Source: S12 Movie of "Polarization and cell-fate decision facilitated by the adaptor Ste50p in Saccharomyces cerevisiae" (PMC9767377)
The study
Yeast exposed to mating pheromone (α-factor) can arrest in G1 and grow a pointed mating projection called a shmoo, but not every cell does so. The authors follow single living cells by time-lapse microscopy to study where Ste50p is, how much of it there is, and how this relates to cell shape.

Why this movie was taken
It belongs to a set used to follow the Ste50p level of individual cells over time in 2 µM α-factor. The cells express GFP-tagged Ste50p; in the paper's described strain (ste50Δ bar1Δ) it comes from a low-copy plasmid under its natural promoter. Left panel: GFP fluorescence, apparently in false colour, grey/black for low signal, then dark red, orange, yellow and white for increasing signal. Right panel: the same field in DIC, showing cell outlines. The paper describes time-lapse frames 10 min apart and recordings of at least 8 h, but the interval for this 38-frame file is not confirmed. No clock or scale bar is visible in the frames supplied.

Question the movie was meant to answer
Does the amount of Ste50p in a single cell change over time in pheromone, and how does it relate to any change in that cell's shape?

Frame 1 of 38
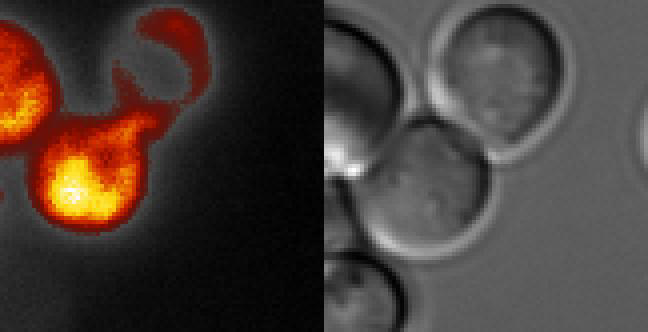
These budding yeast cells sense mating pheromone through the receptor Ste2p, whose G protein releases Gβγ to start a MAP kinase cascade: Ste20p activates Ste11p, then Ste7p, then Fus3p and Kss1p. Ste50p is the adaptor that binds Ste11p and helps bring it to activators at the membrane, partly through Cdc42p. In other work, strong signalling arrests cells in G1 through Far1p and directs growth into a shmoo. If the strain is bar1Δ as described, these cells cannot degrade α-factor, so the stimulus should last. The experiment asks whether each cell's Ste50p level changes over time and with its shape.

At the start, the cells are rounded and none in view has a clear pointed projection in DIC. They already differ in Ste50p: the central cell and its partly visible neighbour are bright, while the cell touching the central one is dim. Plasmid copy number or expression history could explain this. Ste50p-GFP fills the cytoplasm unevenly, and the dim cell's signal is pushed into a crescent around a large dark space, probably the vacuole. A tongue of signal in the central cell reaches the contact with the dim cell, perhaps a division site or early polarity, but one frame cannot distinguish them.

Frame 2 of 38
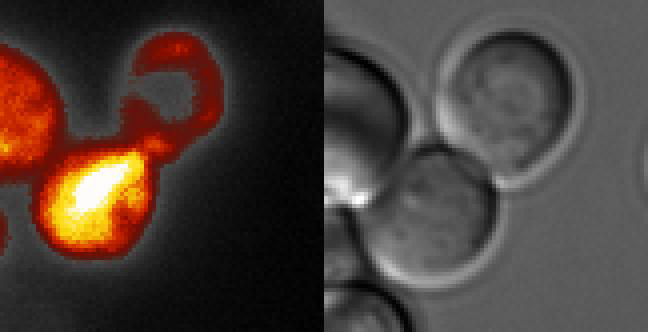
The central cell now shows a higher Ste50p-GFP signal, while its large bright neighbour has dimmed slightly and the dim cell has changed little. The whole group has drifted together, but the three signals did not change together, so a uniform change in illumination is unlikely. New synthesis outpacing Ste50p loss could explain the rise, but so could cytoplasm shifting through the focal plane, and two frames cannot separate these.

Ste50p has also been redistributed in the central cell: the brightest pool was opposite the dim cell and now forms a band running toward their contact, while the dark gap lies nearer the far side. Probably a vacuole moved and displaced the cytoplasm, though early polarity is possible. DIC shows the cell still rounded, so no shmoo has formed.

A correction to the earlier note: the tongue now resolves into a small spot beyond a dimmer gap, so it may belong to the dim cell's side of the contact.

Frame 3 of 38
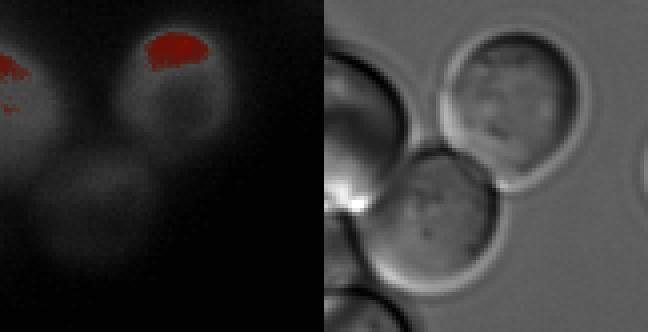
All three cells have lost Ste50p-GFP signal, but probably not Ste50p itself. The loss deepens across the group, from the touching cell through the large neighbour to the central cell, which is now the faintest. The background haze changes the same way: it is unaltered beyond the touching cell's outer side and falls to black beyond the central cell. DIC is as sharp as before, so the cells have not left focus. Fluorescence light that failed unevenly across the field explains both the dimming and the apparent reversal of rank. Degradation of nearly all the Ste50p in one interval is not needed and would be very fast. A companion recording of another shmoo-forming cell shows the same brief, uneven loss while its DIC image is unaffected.

In the touching cell, Ste50p-GFP is strongest in a cap at the pole away from the contact, where its crescent was already brightest. That pole is also on the better-lit side, so the cap is poor evidence for a polarity site, and cytoplasm displaced by the vacuole is enough to explain it. The contact spot cannot be detected in this light. Both cells are still rounded in DIC, without visible shmoo growth.

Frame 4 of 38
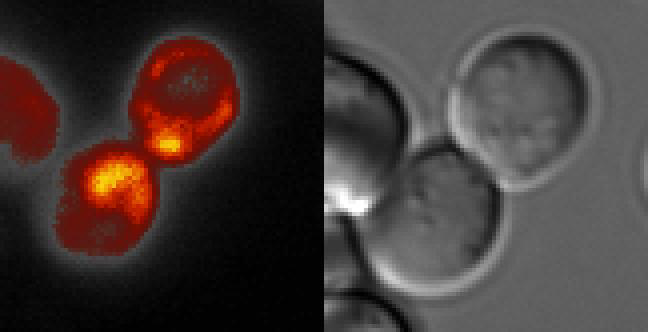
The central cell has regained a strong Ste50p-GFP signal, so its apparent collapse was not degradation. Losing nearly all the protein and then remaking it, with time for new GFP to mature, would be very fast. The light is still uneven: the haze beyond the central cell's far end remains much darker than before the drop, while it is normal beyond the touching cell. The central cell and the large neighbour may therefore still look too dim, and the touching cell's near equality with the central one is not a fair comparison of Ste50p amounts.

Both touching cells hold their strongest Ste50p pools on the sides facing each other. In the central cell the dark far end may be partly a vacuole and partly weak light, so its pool does not yet show polarity. The touching cell is brighter than before the drop, its cap at the opposite pole has gone, and signal now runs around a paler, probably vacuolar, centre. This argues against a stable polarity site at that pole. Its spot lies clearly on its own side of the contact, supporting the earlier correction. Displaced cytoplasm or early polarity near a division site could explain it, but both cells remain rounded in DIC, without a shmoo.

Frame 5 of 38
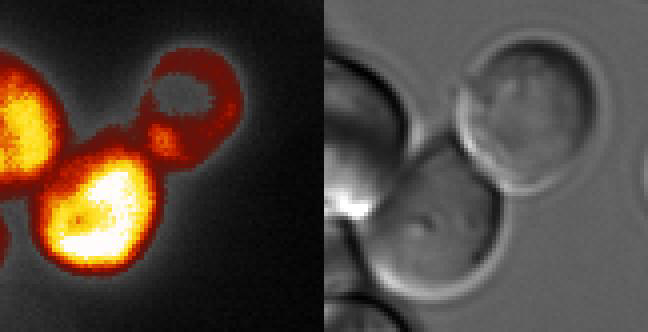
The central cell has begun to change shape. In DIC the end facing the gap between its two neighbours has drawn out from a smooth curve into an angular corner, while the opposite side stays round. Polarised wall growth could be starting there, although squeezing between neighbours could also shape the corner, and no distinct shmoo has formed. The touching cell remains round.

The central cell and its large neighbour again show strong Ste50p-GFP signal, and the background haze has recovered with them, so the even light has probably returned. The central cell's far end, dark a frame ago, has refilled for the same reason, perhaps helped by a moved vacuole. Part of the central cell is now saturated over a larger area than before the light failed, so a real rise in Ste50p is possible. The two uneven frames in between say little about Ste50p amount.

The touching cell has dimmed back to about its level before the drop, with a rim of cytoplasm around a sharply dark space, probably its vacuole. Its contact spot persists, dimmer, suggesting a recurring cytoplasmic pocket or a site of local recruitment.

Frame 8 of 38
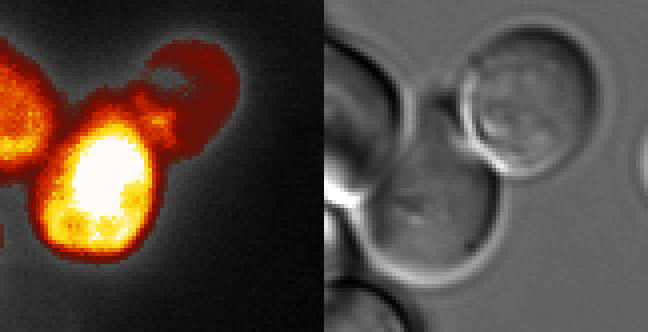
The central cell has probably begun polarised growth. In DIC its end nearest the gap between its two neighbours has drawn out into a narrow extension, clearer over the last two frames, while the rest of the cell stays round. After allowing for the whole group's small drift, the tip has still advanced. Persistent Gβγ–Cdc42p signalling could be steering secretion and wall growth there, making this an early shmoo, but the crowded outline cannot yet exclude a bud.

Ste50p-GFP in this cell dipped, then rose to a large saturated pool in the half leading toward the extension, while the tip stays dim. Thus Ste50p is not visibly concentrated at the tip, although a thin or out-of-focus tip would also look faint. The dark gaps change place each frame, fitting mobile vacuoles displacing cytoplasm.

The large neighbour has dimmed, while the touching cell remains faint and round. Its contact patch widened, then became irregular beside the extension, where the two cells' signals may overlap.

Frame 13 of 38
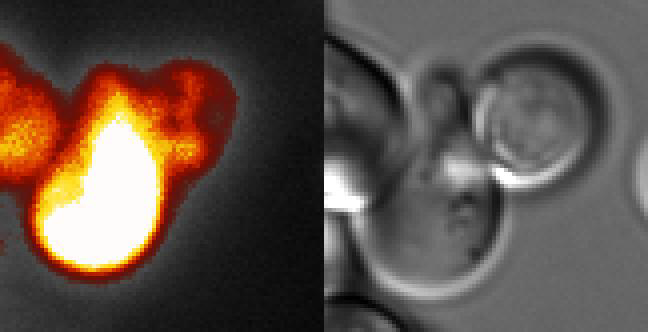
The central cell has kept growing at one site, so the extension is now a clear finger with a rounded tip in DIC. The tip advanced while both round cells drifted the other way, so drift cannot explain it. Its Ste50p-GFP signal tapers from the body into the finger's base without a sharp constriction. This favours a shmoo over a bud, though the neck is crowded. Cdc42p-directed secretion is probably feeding the fixed site.

The same cell gained Ste50p-GFP signal over several frames until most of its body saturated the display, while the large neighbour stayed roughly steady. This sustained rise is better evidence for accumulation than the early swings were, although saturation hides further gains and thickness or focus still matters. The finger's tip has brightened but remains dimmer than the body, so there is no sign of tip enrichment.

The touching cell stayed round with much less Ste50p. Its contact patch spread and broke into strands, probably cytoplasm displaced by vacuoles. More Ste50p accompanies projection growth here, but two cells cannot show cause.

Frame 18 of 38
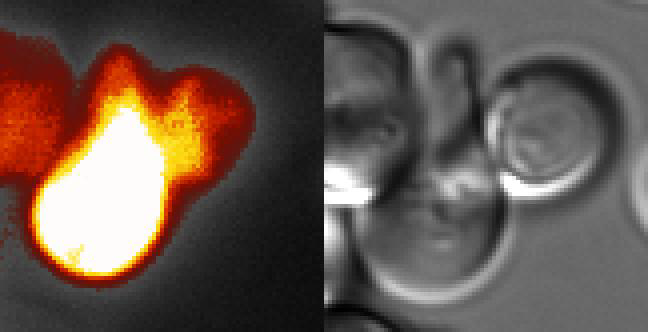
The central cell keeps putting its growth into one projection. In DIC the finger has lengthened at every step while its sides stay roughly parallel, and the round body has barely changed size. That fits Cdc42p-directed secretion held at one tip. The finger remains continuous with the body, with no separation of a daughter, which strengthens the shmoo reading over a bud.

Ste50p-GFP now saturates nearly the whole body and reaches toward the finger's base. The dimmer side region filled early and only partly returned, probably as vacuoles shifted, and saturation hides any further gain. The tip brightened briefly, then faded again, so tip enrichment is still unsupported.

The large neighbour has dimmed steadily while its outline broadened and changed, so swelling, movement or focus could contribute as well as Ste50p loss. The touching cell stays round and has been displaced slightly away, perhaps pushed by the finger. Its contact patch has widened, though spillover from the bright cell may add to it. High Ste50p still accompanies the only clear projection.

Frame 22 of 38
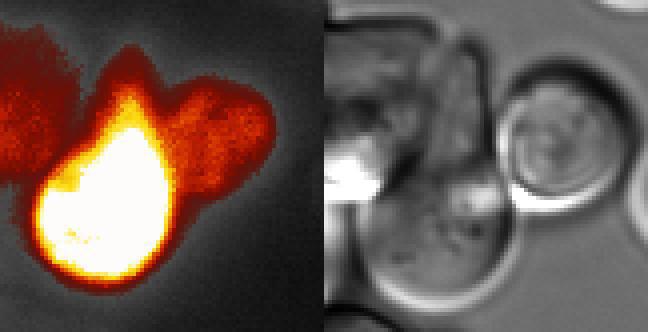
The touching cell has spread its Ste50p through its cytoplasm rather than keeping it at the contact. Its patch persisted, split into two pieces, then vanished within one interval, while signal across the rest of the cell rose. A shifting or reshaping vacuole probably released the displaced cytoplasm, although a focal change could help. The adjoining bright cell stayed saturated as the patch vanished, so the spillover I suggested earlier cannot have been its main source. A lasting polarity site there also now looks unlikely, and the cell remains round.

The central cell's projection has nearly stopped lengthening and looks broader and blunter in DIC, as the large neighbour's edge extends against it. Crowding may be hindering the tip, or polarised secretion may be spreading more widely. Ste50p-GFP retreated from the outer finger over several frames, through exclusion by organelles, local loss or tilt out of focus. The body stays mostly saturated, so a projection can persist without tip enrichment, but changes in total Ste50p cannot be read.

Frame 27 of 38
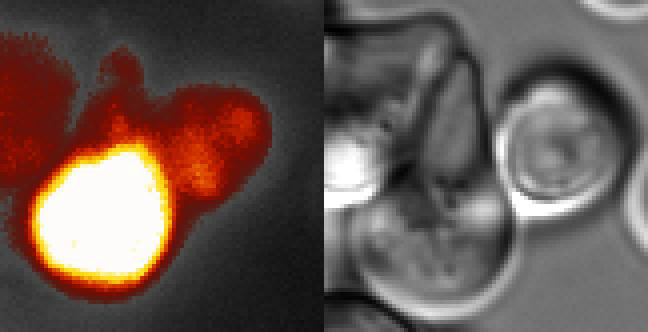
The central cell has probably moved a vacuole into its projection. In DIC a smooth, lens-shaped compartment has become sharply outlined there, while Ste50p-GFP withdrew to the base, mostly within one interval, and has stayed low since. Only a faint cap remains at the tip, as expected if the vacuole squeezed the cytoplasm aside. Tilt out of focus could contribute, and the sharp new boundary at the base means a separating compartment cannot be fully excluded. Local Ste50p breakdown seems less likely, because the body stays saturated. The projection has not clearly lengthened and now looks tapered, so growth has probably stalled while the shape persists.

The large neighbour has kept growing on one side: its edge has closed against the central cell's tip and now rises past it as a broad, rounded lobe. This may be a blunt projection, a bud or lopsided swelling, and its pressure could be shaping the finger. The neighbour has dimmed further, through Ste50p loss, bleaching or focus, so directed growth here does not come with a visible rise in Ste50p.

The touching cell has regathered Ste50p into two patches, one toward the central cell, around a dimmer middle. It remains round, so shifting organelles explain this better than polarity.

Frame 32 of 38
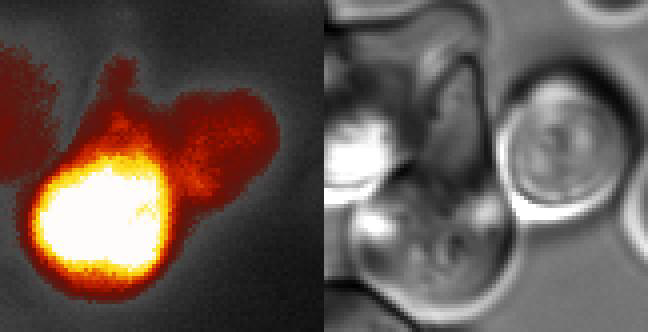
The central cell has stopped extending its projection but still holds the shape, and its Ste50p-GFP may now be starting to fall. Saturation hid any change earlier, but the body's far end and the side leading to the projection have now dropped out of saturation, with the clearest step midway through this interval and little change since. Ste50p loss outpacing synthesis could explain this. However, the touching cell also dimmed around that step, so bleaching or a focal shift is at least as plausible, and the still-saturated core prevents measurement.

The large neighbour has pushed its lobe well beyond the central cell's tip, overhanging it in DIC without a visible wall separating lobe from cell. The lobe carries little Ste50p-GFP and the cell's signal remains low. If this is a projection, high Ste50p in view of the display is not required for it, but a bud, or a lobe lying above the focal plane, is also possible.

Ste50p has re-entered the central cell's projection base in a narrow tongue that strengthened, then partly retreated, while the tip signal changed from a nearly isolated patch to one joined with the body. The compartment's sharp lower boundary in DIC has also softened, making the separation I left open less likely. Cytoplasm probably runs past a vacuole that is shifting.

The touching cell, still round, has lost most of its outer patch but keeps the one facing the central cell.

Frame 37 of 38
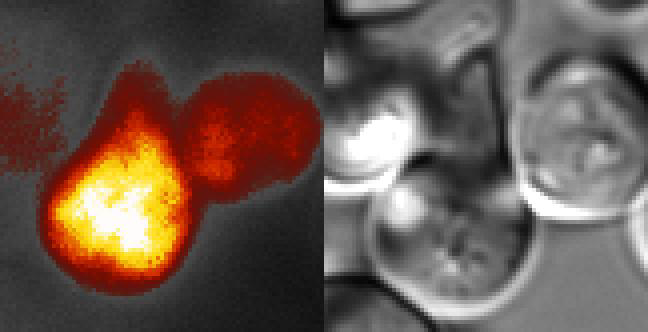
The central cell is probably losing Ste50p now, while its projection persists without lengthening. Its saturated core shrank over successive intervals to irregular remnants, a sustained fall rather than flicker. The large neighbour faded too, but the touching cell held or slightly gained signal, so uniform bleaching or dimming cannot explain everything. Loss exceeding synthesis fits, although a focal shift or spread of cytoplasm into the projection could contribute, and remaining saturation prevents measuring the total.

The large neighbour keeps its lobe over the central cell's tip, pressed close enough to form bright oblique lines along their boundary in DIC, while its Ste50p-GFP is now barely visible. Confinement by this lobe could help hold the projection at its length.

Ste50p-GFP has refilled the projection's base and tapers continuously to the tip, as the compartment's outline fades in DIC. The vacuole has probably moved or changed shape, letting cytoplasm return. This continuity further supports a shmoo over a separating daughter. The tip is still dimmer than the body.

The touching cell remains round and fills a broader area, mostly late in the interval, through swelling, flattening or focus. It regained an outer patch, again fitting shifting organelles.

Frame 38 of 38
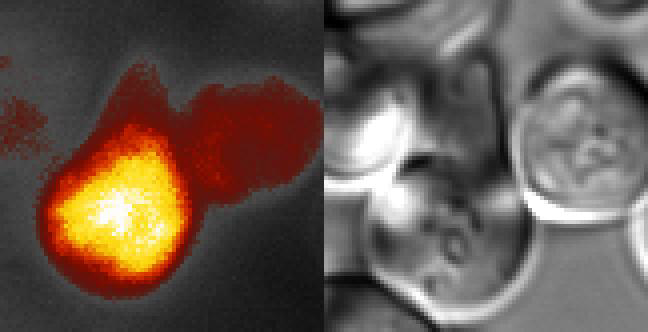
The central cell ends the movie with its projection intact but not visibly longer, and its Ste50p-GFP signal falls again, leaving only a small saturated core. This time the touching cell and the large neighbour dim as well, so this last drop is weaker evidence for Ste50p loss in one cell. DIC also shows different internal detail, including a small ring-like structure in the central cell's body, so a focal shift may contribute, alongside possible bleaching. The projection's base has dimmed too, perhaps as organelles displaced cytoplasm, and the tip remains unenriched.

The touching cell has lost its outer patch and most of the one facing the central cell, again arguing against lasting polarity sites, and it remains round.

Overall, the central cell's Ste50p signal rose strongly as its projection grew and declined after growth stalled, while the round touching cell stayed much dimmer. That links high Ste50p with the one clear shmoo here. The large neighbour complicates the picture, because it pushed out a broad lobe while its Ste50p signal fell, although whether that lobe is a projection is unknown. Saturation and so few cells leave cause unresolved.

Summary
Mating pheromone acts through Ste2p and Gβγ to activate the Ste11p–Ste7p–Fus3p/Kss1p cascade. Ste50p binds Ste11p tightly and associates with active Cdc42p [PMC8533825], while Cdc42p directs secretion and wall growth toward a projection. If frames are 10 min apart, which is unconfirmed, the movie spans about 6 h.

At frame 1 the cells were rounded and differed in Ste50p. In frames 3 and 4 the signal fell and recovered unequally because fluorescence light was uneven across the field, not through protein turnover. The central cell became angular at frame 5 and was extending by frame 6 (~50 min), with a clear finger by frame 13 (~2 h). Its Ste50p-GFP rose over this period to saturate most of the body. Extension nearly stopped by about frame 20 (~3.2 h), although the shape persisted. From about frame 24 (~3.8 h) Ste50p had largely left the projection, probably displaced by a vacuole; signal later returned. The body lost saturation from about frame 30 (~4.8 h), clearly so by frame 38 (~6.2 h). The touching cell stayed round and much dimmer after frame 8. The large neighbour dimmed from about frame 15, yet grew a broad lobe past the central cell's tip.

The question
Partly answered. Ste50p-GFP signal in the central cell changed over time: partly saturated at frames 2 and 5, mostly saturated by frame 13, still so at frame 27 and lower at frame 38. Its rise accompanied projection growth, and its clear decline came only after growth stalled. The touching round cell never reached such a level, so high Ste50p and the one clear shmoo went together. Shmoo-forming cells in two companion movies also rose to saturation and later declined. In one companion without shmoos the signal rose too, but on a different display scale, so levels cannot be compared.

The order of the two is unclear, because extension and the strong rise began at nearly the same time. Saturation hides the peak, focus and bleaching may affect the late fall, and few cells can be followed. The neighbour's lobe grew as its Ste50p signal fell, so the link may not hold for every directed growth. The movie shows association, not cause.

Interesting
1. The projection excluded most Ste50p from about frame 24, where DIC shows a sharply bounded compartment. A vacuole probably entered it, pushing cytoplasm aside; moderate confidence, since a septum is not fully excluded. A vacuolar membrane marker (Vph1-mCherry) and Calcofluor wall staining in three dimensions would distinguish them.

2. The projection stalled as the large neighbour's growing edge closed against its tip and then overhung it. Contact may have blocked growth, or signalling may have fallen; low confidence. Comparing isolated and confined cells in a microfluidic chamber, with polarity and Fus3p activity reporters, would test this. The same reporters, with a bud-neck marker, would show whether the neighbour's lobe is a projection, a bud or swelling.

3. Touching cells in shared medium behaved differently, and the projecting cell's Ste50p stayed highest in the body rather than at the tip. Total Ste50p may matter more than tip accumulation, or plasmid copy number may merely vary; low confidence. Integrated STE50-GFP with a constitutive volume marker would address copy number and thickness, and inducible Ste50p could test cause.

